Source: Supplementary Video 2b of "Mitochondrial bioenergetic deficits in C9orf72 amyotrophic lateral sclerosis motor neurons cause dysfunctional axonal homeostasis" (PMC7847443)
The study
The authors grow spinal motor neurons from induced pluripotent stem cells of ALS patients carrying the C9orf72 repeat expansion, and from gene-corrected (isogenic) controls. They examine axons, mitochondria and energy metabolism, and test what overexpressing PGC1α, a regulator of mitochondrial biogenesis, does.

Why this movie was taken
It is the isogenic control half of a pair (2a is the C9orf72 mutant neuron), both with lentiviral PGC1α overexpression. Mitochondria are labelled with mitoDsRed2, shown here as white on black. Single panel: a roughly 100 µm stretch of one axon in live culture at about day 21 after plating; the area outside a polygon around the axon is black. Each frame is a maximum projection of a small z-stack at 63x, one every 5 s; the printed clock runs from 0 to 240 s. Scale bar 10 µm. Which end faces the cell body is not stated, nor whether the stretch is proximal or distal.

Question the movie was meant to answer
How do mitochondria behave over time, and how many are there, in the axon of a gene-corrected motor neuron overexpressing PGC1α?

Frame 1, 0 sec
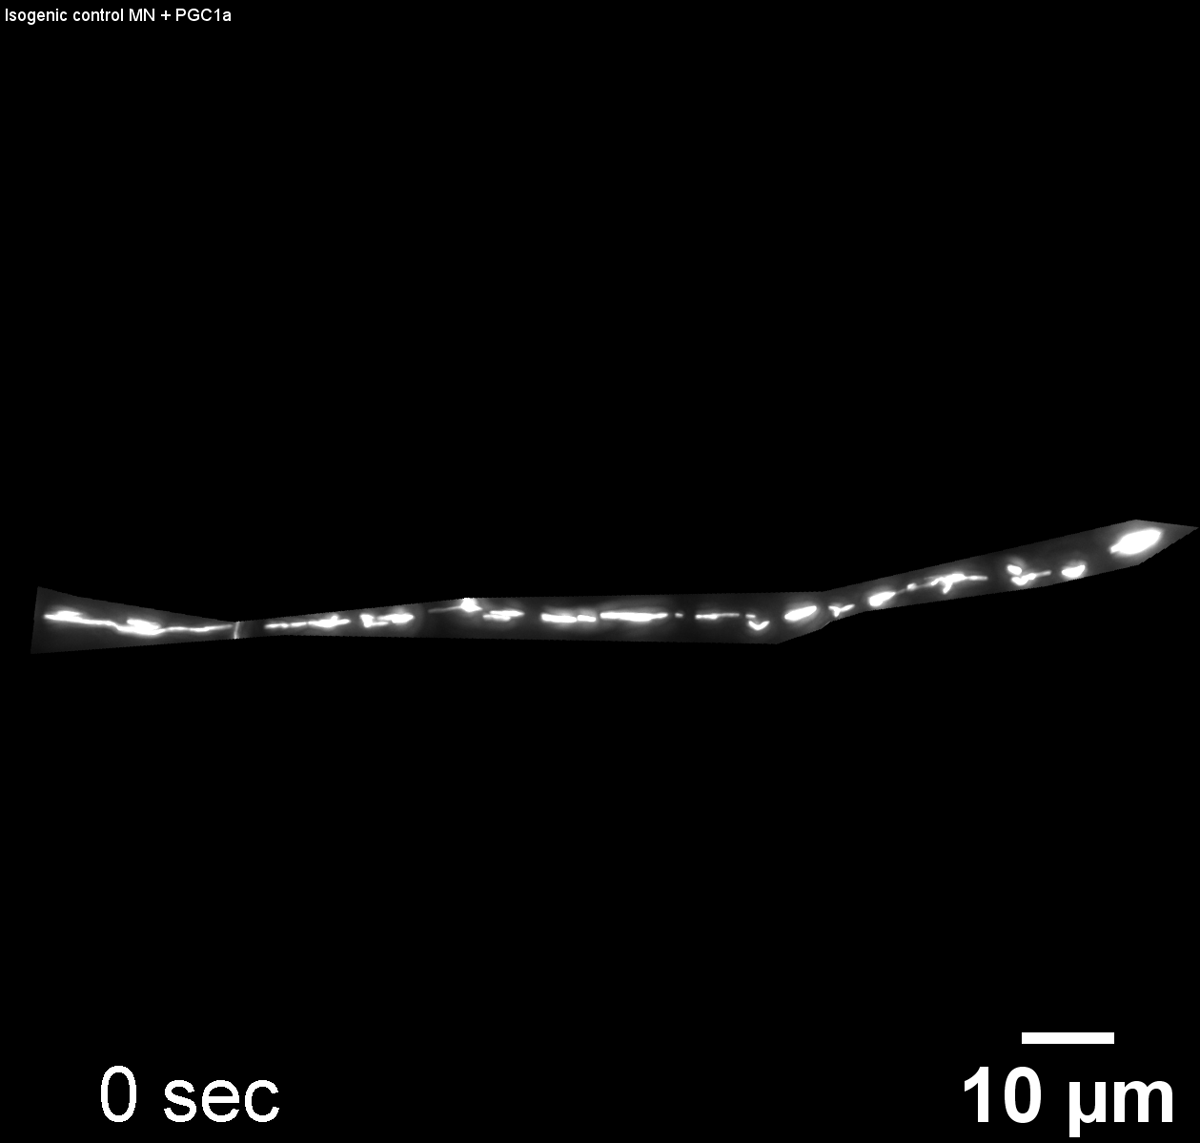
A human motor neuron must power an axon that is very long relative to its cell body, and it does so by spreading mitochondria along the shaft. Kinesin-1 carries them outward and dynein carries them back along microtubules, through Miro/TRAK adaptors, while anchors such as syntaphilin hold many in place; fusion, fission and mitophagy reshape and renew the pool. PGC1α coactivates nuclear genes for mitochondrial biogenesis, so overexpressing it should enlarge the supply. This gene-corrected neuron shows what that supply looks like without the C9orf72 repeat. MitoDsRed2 fills the matrix, so it reports where mitochondria are and their shape, not their ATP output or current membrane potential.

At the start the axon is well stocked: roughly twenty mitochondria or clusters line up along its path, with gaps of only a few micrometres. They range from a tiny dot to rods of about 7 µm and a thin, nearly continuous chain some 20 µm long at one end. Bent or branched profiles may be single organelles or overlapping neighbours, and the brightest, thickest bodies are saturated and probably hide several, so the count is a minimum. One frame cannot separate moving from anchored mitochondria; four minutes is long enough to catch transport, but too short to see biogenesis.

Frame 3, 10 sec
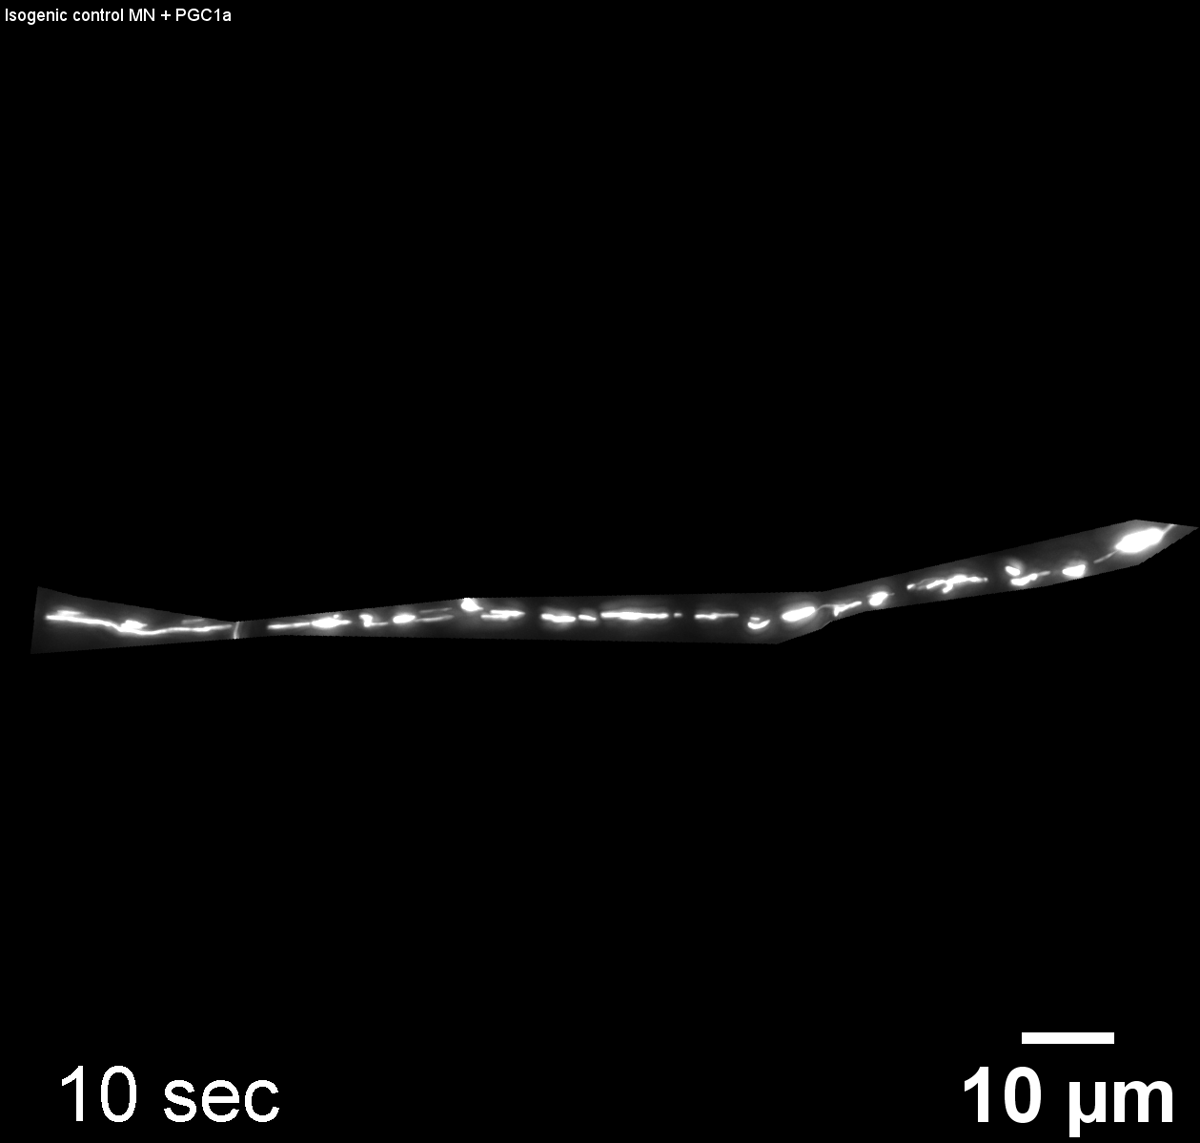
Most of the axon's mitochondria stay anchored while a slender minority moves past them, so this is a mixed pool. Over 10 s the long central rod, the small dot beside it and the thick bodies near the bend hold their places, probably tethered to microtubules or actin. By contrast, two thin parallel mitochondria now lie in a gap that held a single one, and thin filaments appear on both sides of the large body at the far end. Another sliver separates from the long chain at the opposite end, supporting the view that several organelles overlap there. Appearing within 5 to 10 s over a micrometre or more fits motor-driven transport better than diffusion, but the sampling is too sparse to track each one or assign a direction.

Two touching pairs in the middle stretch also open narrow gaps. Short-range sliding of neighbours or Drp1-mediated fission could do this; matrix label in a projection cannot tell which.

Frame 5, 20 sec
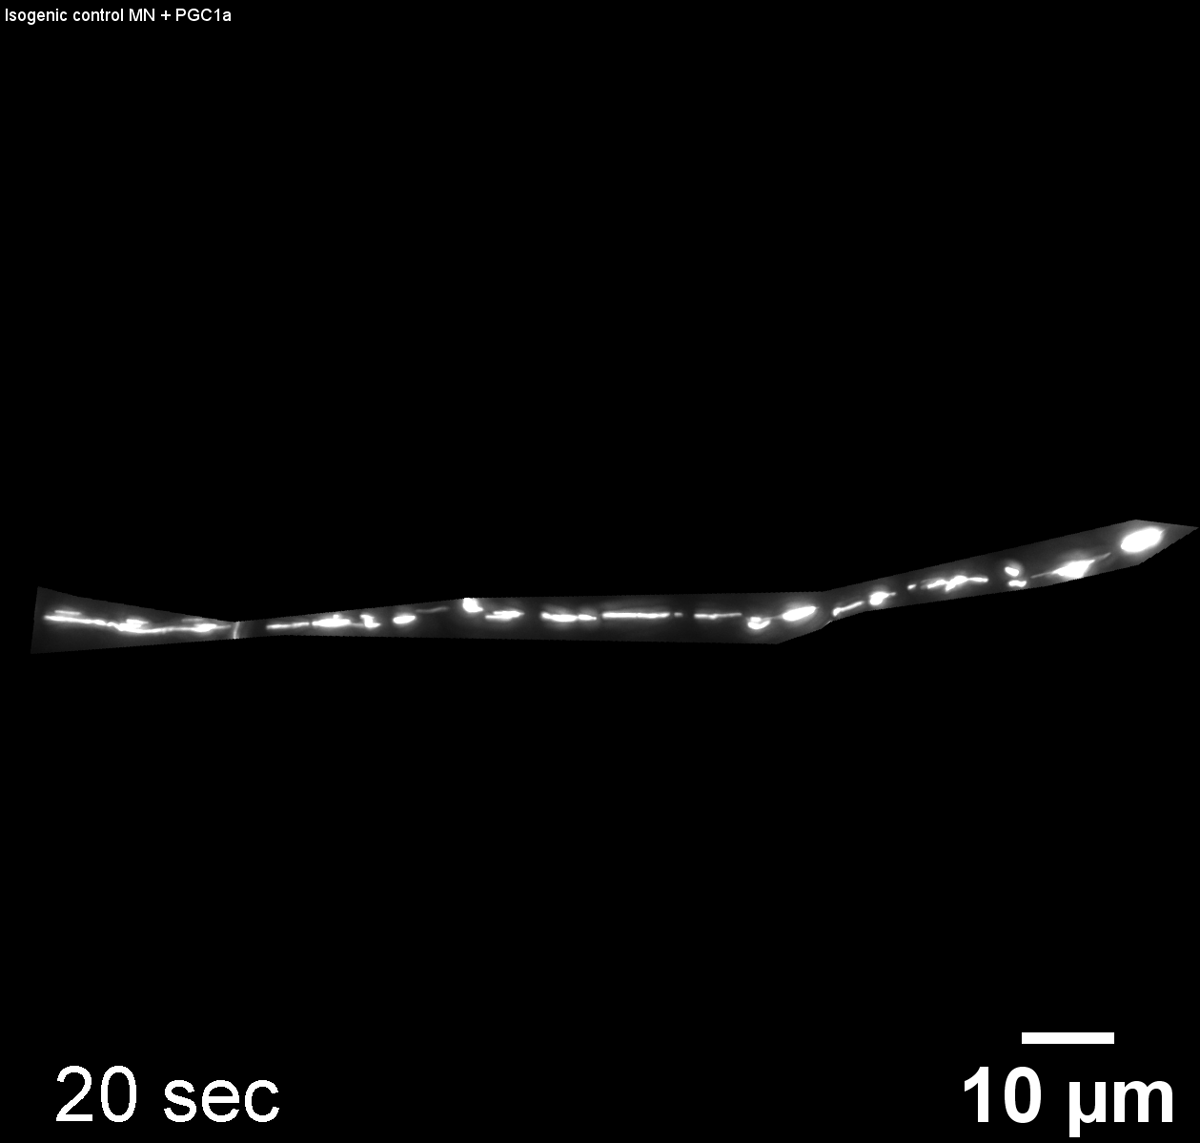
The axon keeps its anchored mitochondria in place while others slip past and gather beside them. The boldest run is near the long chain: a bright mitochondrion about 4 µm long lies in the gap just outside it at 15 s and is gone by 20 s, as the chain's inner end thickens about 7 µm further on. If this is one organelle, it moves at about 1.4 µm/s, which needs a motor.

Near the far end, the compact body just inside the largest one grows from about 2.5 to 4 µm within 10 s and is flanked by thin filaments on both sides. Meanwhile its neighbouring pair loses a roughly 2 µm tail, and the filament beside the largest body pulls clear of it. Arrival of thin mitochondria from one or both sides fits best, and fusion with the resident body is possible, but biogenesis is far too slow.

One of the two parallel mitochondria in the mid-axon gap has already gone by 15 s, supporting brief transit. At the bend, the thin profile on one side of the thick body disappears and one appears on its other side, perhaps a single organelle passing at about 1 µm/s.

One midstretch pair is joined again, so its earlier gap was probably short-range sliding rather than lasting fission.

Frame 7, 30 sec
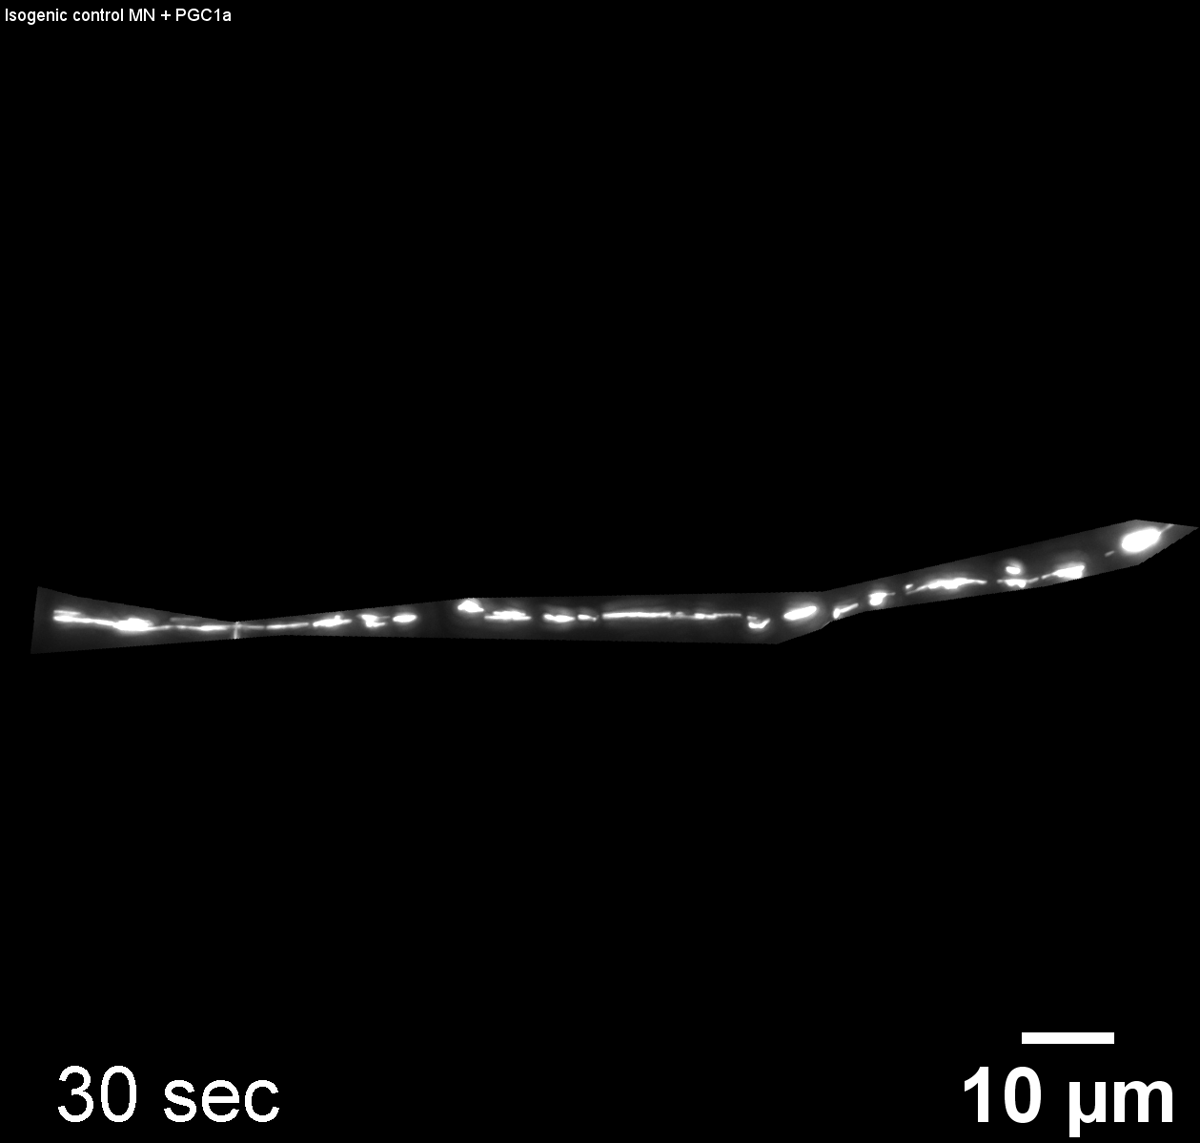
Thin mitochondria are being carried along the axon past anchored ones, and at three sites the movement now has a likely direction: away from the end with the largest body, toward the long chain. A filament beside the thick body at the bend is gone by 25 s, as an extra profile appears just beyond it. By 30 s, thin material bridges the gap between the central rod and its neighbour. If this is one mitochondrion, it travels at roughly 1 µm/s, in the range known for microtubule motors. In the chain, the thickening that arrived at the inner end by 20 s shifts about 7 µm outward by 30 s, reaching the thick part. Without the axon's orientation, this could be kinesin or dynein.

Near the far end, the swollen compact body shrinks again while a filament stretches from it to the neighbouring pair, then flanks that pair. This weakens my earlier suggestion of fusion there: overlap during passage, perhaps with brief contact, is likelier. The bridge at the central rod may also be overlap.

The thin profile in the mid-axon gap has left, while the thick bodies remain in place.

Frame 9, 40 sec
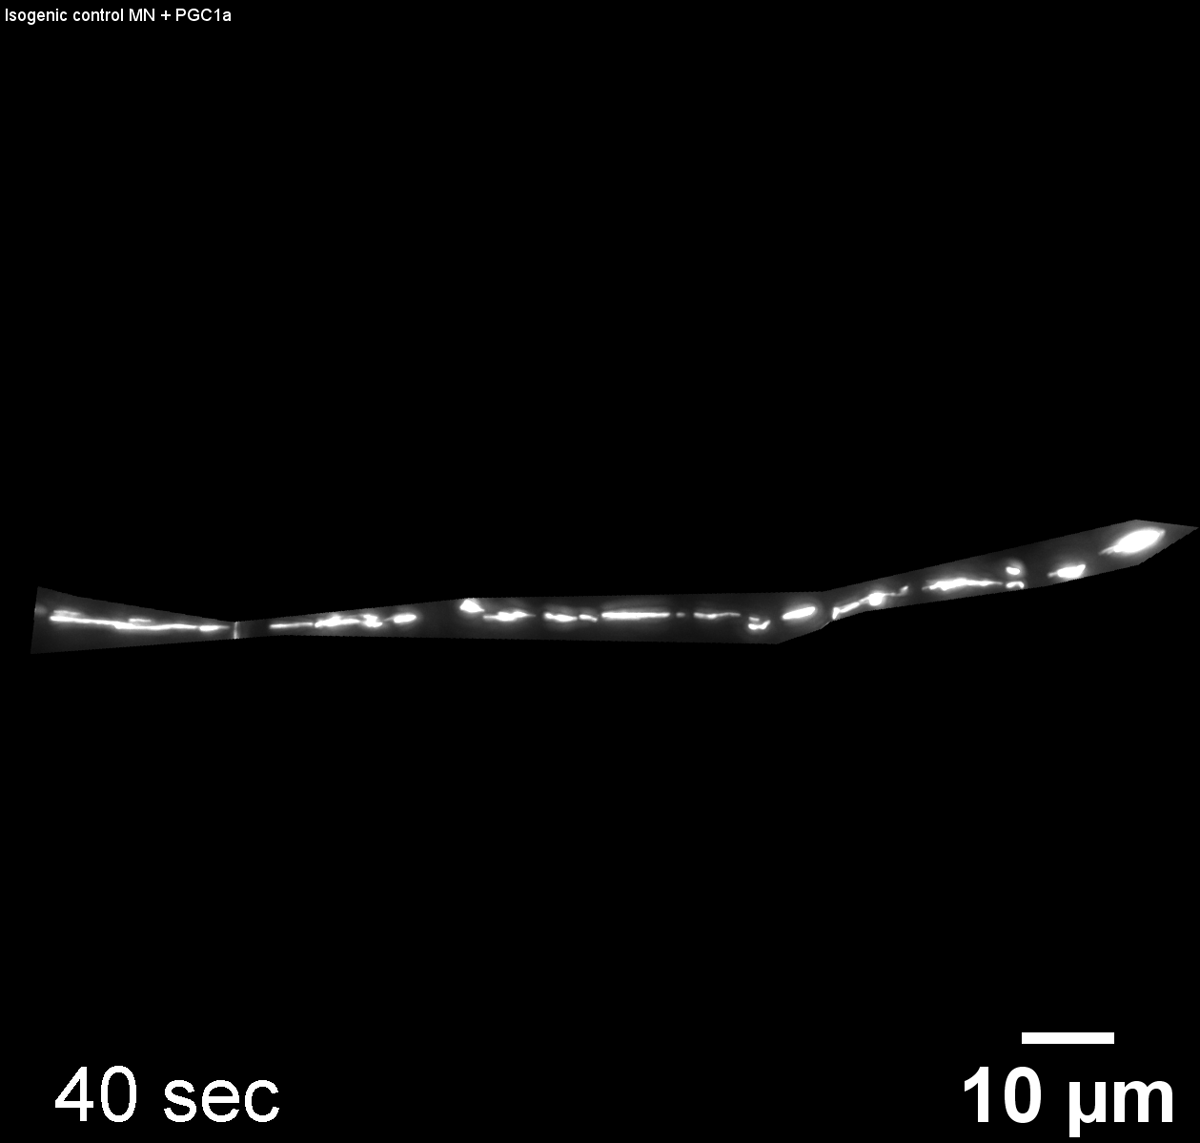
The axon keeps moving thin mitochondria past resident ones, and this interval supports last note's direction: away from the end with the largest body. The filament beside the far-end pair reaches the neighbouring long rod by 35 s and no longer flanks the pair at 40 s, a shift of about 4 µm that fits stop-and-go motor transport. Ahead of that rod, a short sliver pulls away from its leading tip and by 40 s touches the next mitochondrion toward the bend. Contact could permit matrix exchange through fusion, but a projection cannot distinguish that from overlap.

At the central rod, the bridge dissolves and the small dot reappears, so overlap or brief contact is more likely than lasting fusion.

In the long chain, the traveller that had thickened one part by 30 s has probably moved on outward by 35 s, leaving the two parallel strands that lay there before. The thick profile was therefore residents plus a passing mitochondrion, not one swelling or dividing organelle. The largest body gains an inward tail as its outer filament disappears, possibly another organelle passing through.

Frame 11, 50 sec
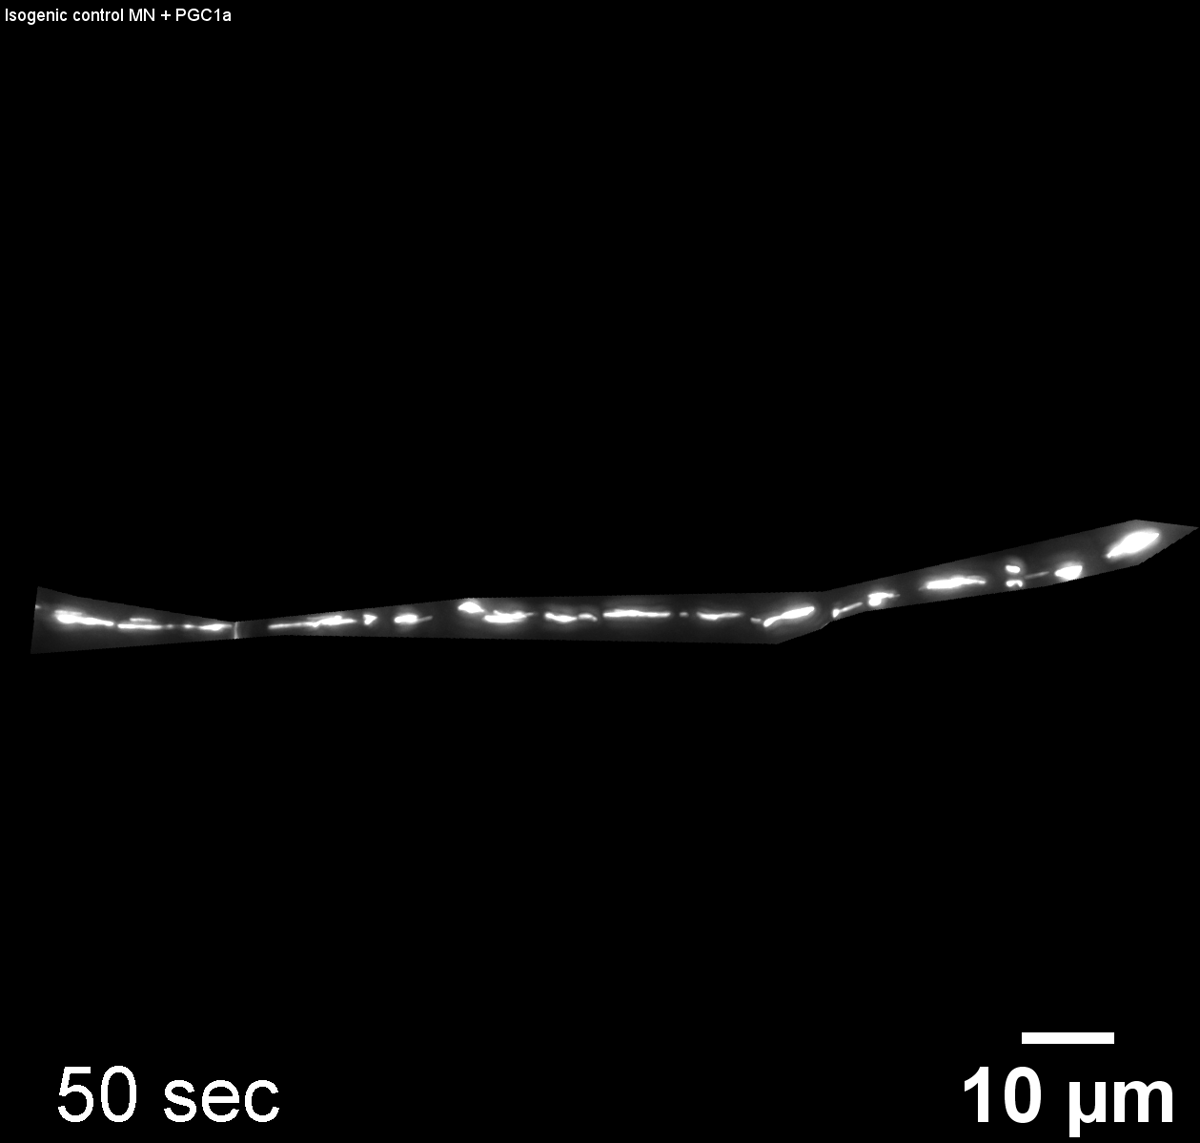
Thin mitochondria keep travelling away from the end with the largest body, and a second one seems to follow the far-end route seen at 20–30 s. The largest body's inward tail reaches further at 45 s. By 50 s it is gone, and a slender filament lies beyond the compact body, short of the pair. If this is one organelle, it covered about 7 µm in 5 s, a fast motor-driven run.

In the empty mid-axon gap, a short mitochondrion appears at 45 s and by 50 s lies against the resident body on the long-chain side, moving the same way but more slowly.

At the bend, the thick body and its hooked neighbour now form one continuous profile, through fusion, overlap or a passing organelle; only persistence would favour fusion.

In the long chain, a second thickening runs outward, about 8 µm from 40 to 50 s, and swells the outermost body. The chain left behind opens into at least three segments, strengthening the view that it holds several mitochondria, although fission is not excluded. Most thick bodies stay put.

